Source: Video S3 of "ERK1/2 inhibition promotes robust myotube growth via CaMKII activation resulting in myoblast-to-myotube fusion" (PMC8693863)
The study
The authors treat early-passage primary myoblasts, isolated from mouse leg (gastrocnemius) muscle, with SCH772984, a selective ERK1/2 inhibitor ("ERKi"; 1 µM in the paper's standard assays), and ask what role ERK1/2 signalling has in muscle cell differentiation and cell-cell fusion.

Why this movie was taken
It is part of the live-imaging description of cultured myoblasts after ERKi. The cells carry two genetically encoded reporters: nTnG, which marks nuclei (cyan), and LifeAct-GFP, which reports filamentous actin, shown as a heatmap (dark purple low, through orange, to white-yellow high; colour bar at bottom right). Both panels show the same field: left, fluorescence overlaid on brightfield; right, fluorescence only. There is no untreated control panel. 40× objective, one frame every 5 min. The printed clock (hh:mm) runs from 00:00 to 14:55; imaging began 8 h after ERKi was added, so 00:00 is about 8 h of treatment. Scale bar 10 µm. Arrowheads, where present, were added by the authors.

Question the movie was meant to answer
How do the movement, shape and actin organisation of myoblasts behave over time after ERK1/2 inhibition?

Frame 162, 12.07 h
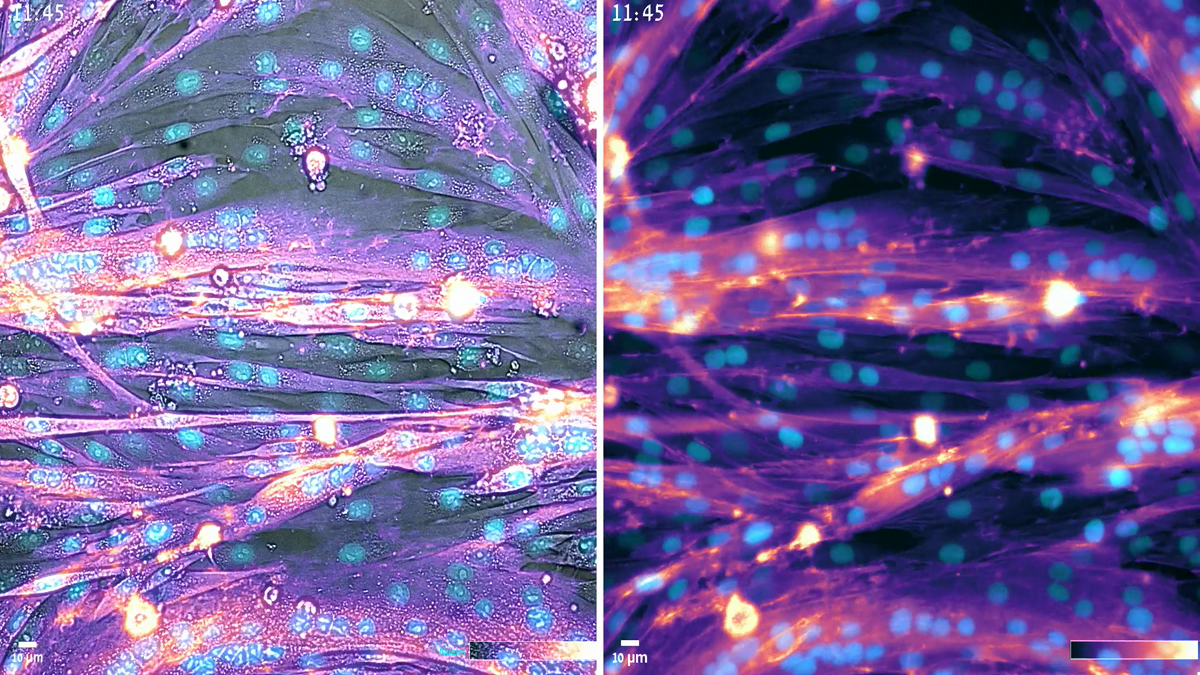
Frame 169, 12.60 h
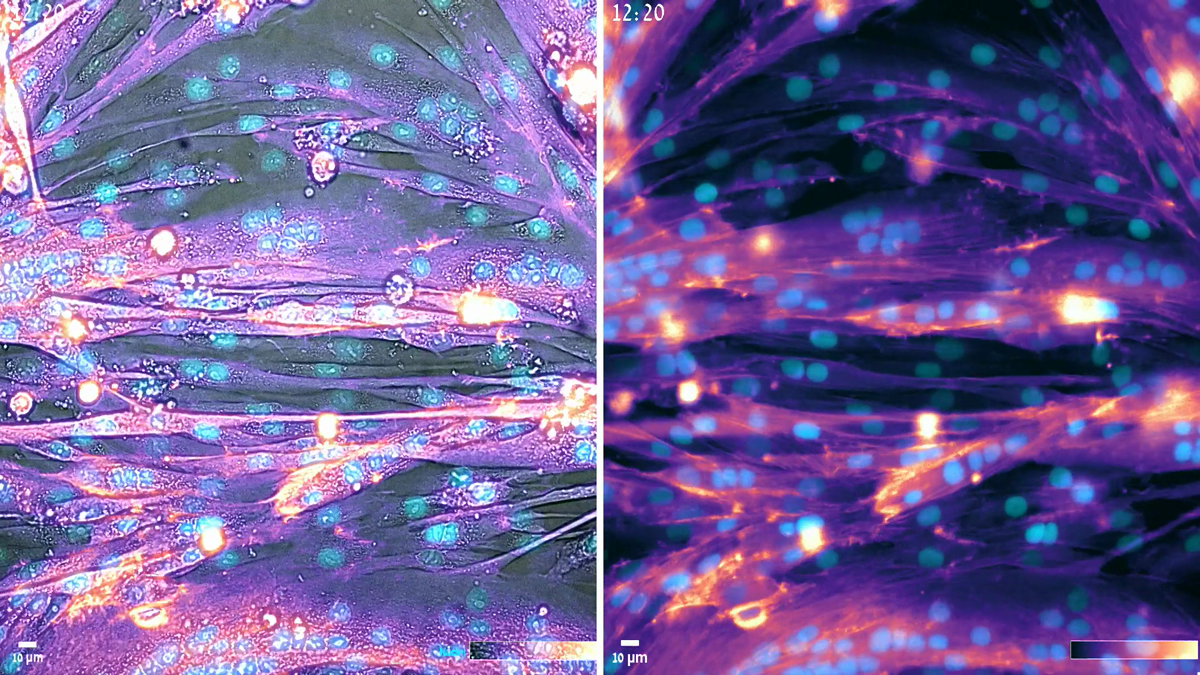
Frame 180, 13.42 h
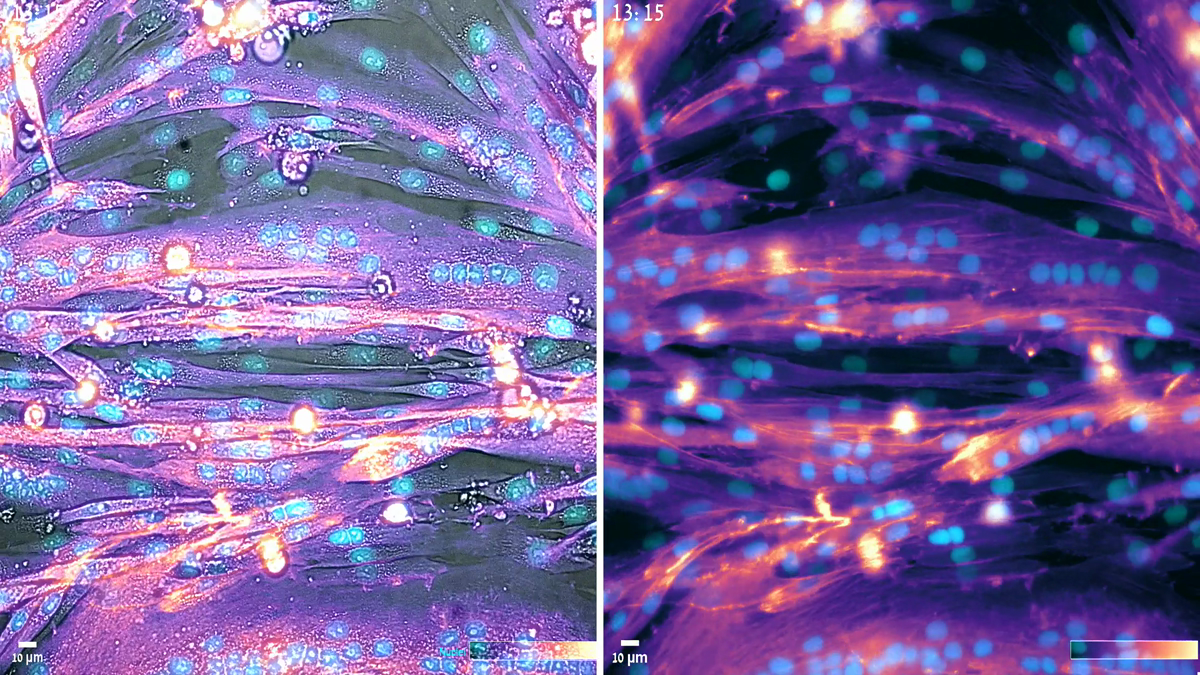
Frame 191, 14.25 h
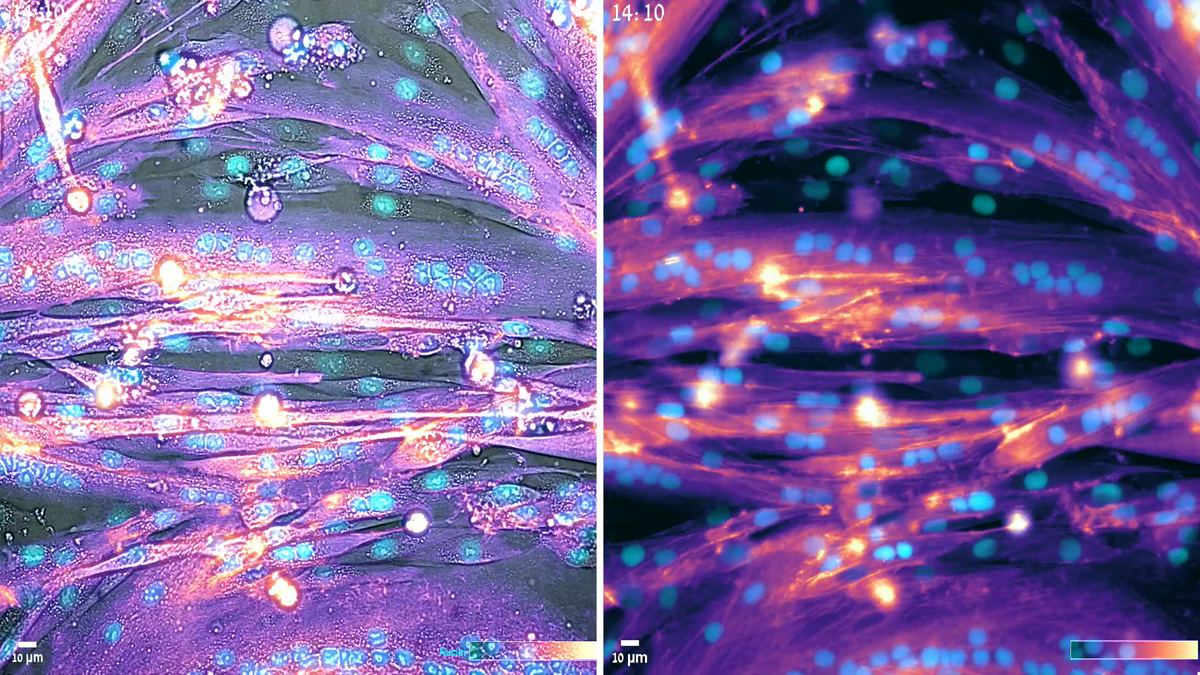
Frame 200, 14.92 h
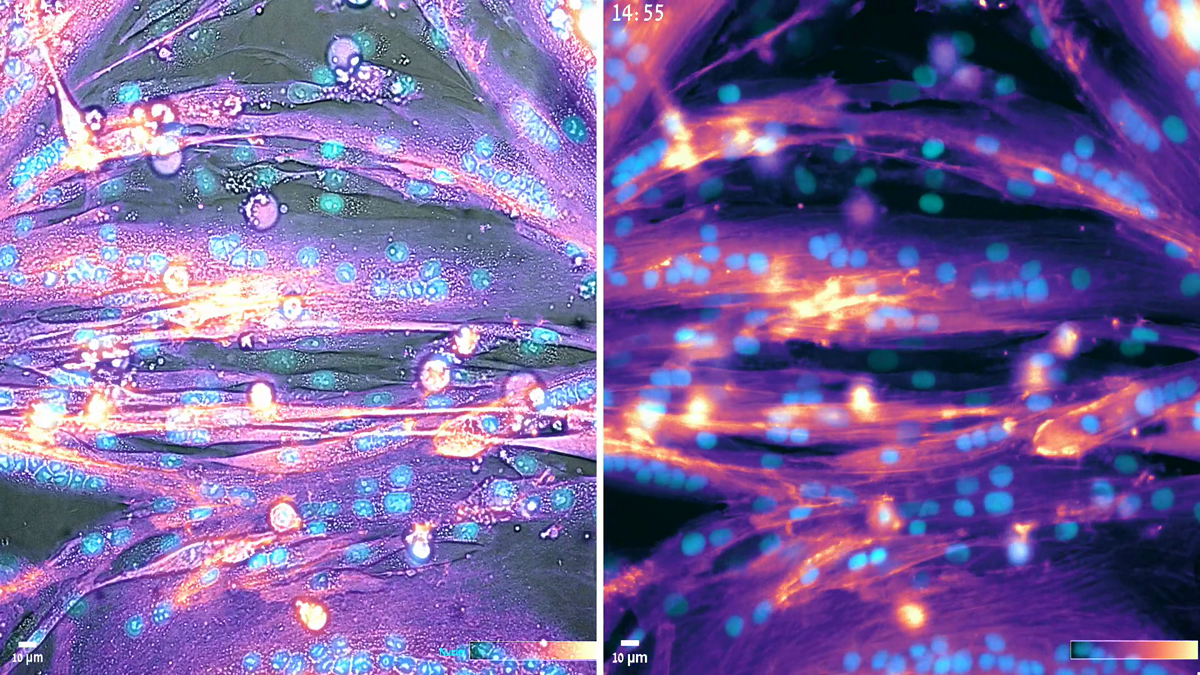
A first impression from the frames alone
A larger, separate nucleus closes up on an existing nuclear file: possible late recruitment into a myotube. Seen: at 13:00-13:15 a nucleus larger than the file nuclei, in a weakly LifeAct-labelled area, sits just behind the row of smaller nuclei. By 13:25-13:55 it touches the row, and afterwards it moves with the group. My notes called it the rear nucleus of one file, but its size and initial separation suggest a different origin. Inference: a mononucleated cell may have been added to an established myotube, or an overlying flat cell may have slid along it. Addition of single cells to growing myotubes is known; catching the moment here would give a time for it.

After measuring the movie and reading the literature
Large nucleus rejoins its own muscle-cell row
One large nucleus that seems to join a row of nuclei in a growing muscle cell had already been touching that row for over two hours; it drifted off the end for under an hour and came back, so this is very probably not a new cell being added.

The first reader saw a large nucleus behind a row of smaller ones at 13:00, watched it close up by about 13:25, and suggested that a single cell had just been added to an established myotube. The test that would settle this, a membrane or cytoplasm-mixing marker, is absent from the movie. The closing movement is real; its history speaks against recruitment.

At 13:00 the nucleus is apart, with an edge gap of about 20 px (11 µm); contact is restored at about 13:30 (scale). It is larger, 1.87 times the median area of its file neighbours. Going backwards, however, the gap vanishes. The nucleus touches the row in 15 of 15 sampled frames from 10:10 to 12:30, is apart in 5 of 5 from 12:40 to 13:20, and touches again in 5 of 5 from 13:30 to 14:10. By eye it belongs to the group from about 08:45. One later measurement disagrees, 11.2 px at 14:30, but the nucleus is still in contact by eye and the masks fail there.

In all 12 brightfield frames viewed from 12:35 to 13:30, granular cytoplasm runs between row and nucleus without a visible border, while cells above the band have dark borders. The row opened a second gap further left at the same time. The inference is that the row briefly spread within one syncytium and its end nucleus returned. What moved it is untested.

Some measurements do not help. The nuclear reporter is near file level (0.92), but nuclei of outside cells overlap that level. LifeAct over the nucleus fell by more than half while it was apart, as a thin separate cell might also show. Another nucleus left the same end of the row at 14:15-14:55 without returning. An accompanying thin cell therefore keeps about 9%.

The same band holds a better candidate for recruitment two hours earlier: a spindle cell on its upper edge loses its outline at about 11:00-11:15, and its dim nucleus brightens and moves into the row. It is one event, with segmentation and stray light as rivals.

Recruitment is the source paper's own conclusion, shown with mixing markers in Figure 2 and counted hourly in this type of movie. Uneven nuclear movement within a fibre is published. One row in Video S6 loosens and regroups similarly, by eye. The finding is ordinary: nuclear rearrangement, read as recruitment because the track began too late.

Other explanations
1. Late recruitment of a single cell at 13:00-13:25 (first reader): about 2%. Against: in the row for hours before, no own outline seen, no step at contact. Its own refutation test ('already inside the band's outline before 13:00') is met.
2. Separate thin cell lying over or under the tube: about 9%. For: large area, one focal plane, LifeAct dip over the nucleus, nTnG not discriminating. Against: it stays with the row for over 4 h, returns to it, and shows no edge.
3. Artefact of display or tracking: about 1%; no repeated frames here, and the gap is visible in both panels.
Earlier entry of this nucleus, before 08:45, is a separate question: the crowded field before frame 123 cannot be tracked. Cannot tell.
Separate event, not the claim (1 nucleus): a spindle cell on the upper edge with its own outline and dim nucleus until about 10:55 loses the outline at about 11:00-11:15, and its nucleus moves to the row. Corrected nTnG is 44-49 from 09:35 to 10:55, then 54, 59, 62, 74, 87 by 11:45; outside nuclei go 97 to 90 and 105 to 114. Fusion about 60%. Against: before 11:05 the mask was partial (91-178 px), one outside nucleus also rose to 126 by 12:15, and light from neighbours or focus could raise the signal.

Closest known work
PMC13518885 (opened, passages), nearest for what is actually seen: tracks nuclei in cultured mouse myofibres; they alternate movement and pauses, at a median 0.21-0.27 µm/min, and differ between nuclei of one fibre. Left over here: a single end nucleus leaving and rejoining a row, in younger ERKi-treated tubes (1 case).
PMC8693863 (source, opened: passages and Fig 2): myoblast-to-myotube recruitment with real mixing markers; the process the first reader proposed, but this event is not a case of it.
PMC3859928 (opened, passage): review; newly fused nuclei move to the tube centre through Cdc42/Par6/Par3 and dynein (citing Cadot 2012, not opened). Relevant to the edge-cell nucleus at 11:00.

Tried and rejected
NTnG as proof of shared cytoplasm for the large nucleus: rejected, since outside nuclei overlap the file level. Absolute intensities: display-scaled composite, so only relative values used. Tracks of the file's leftmost nucleus and the edge-cell nucleus collapsed onto one object at frames 168-170; edge-cell values after 166 are not used. Merged masks: large nucleus at frames 136-141, 166 and 199. Teal against blue hue as a sign of a different cell: rejected, because it follows the local LifeAct overlay and neighbouring file nuclei turned teal too at frames 174-178.

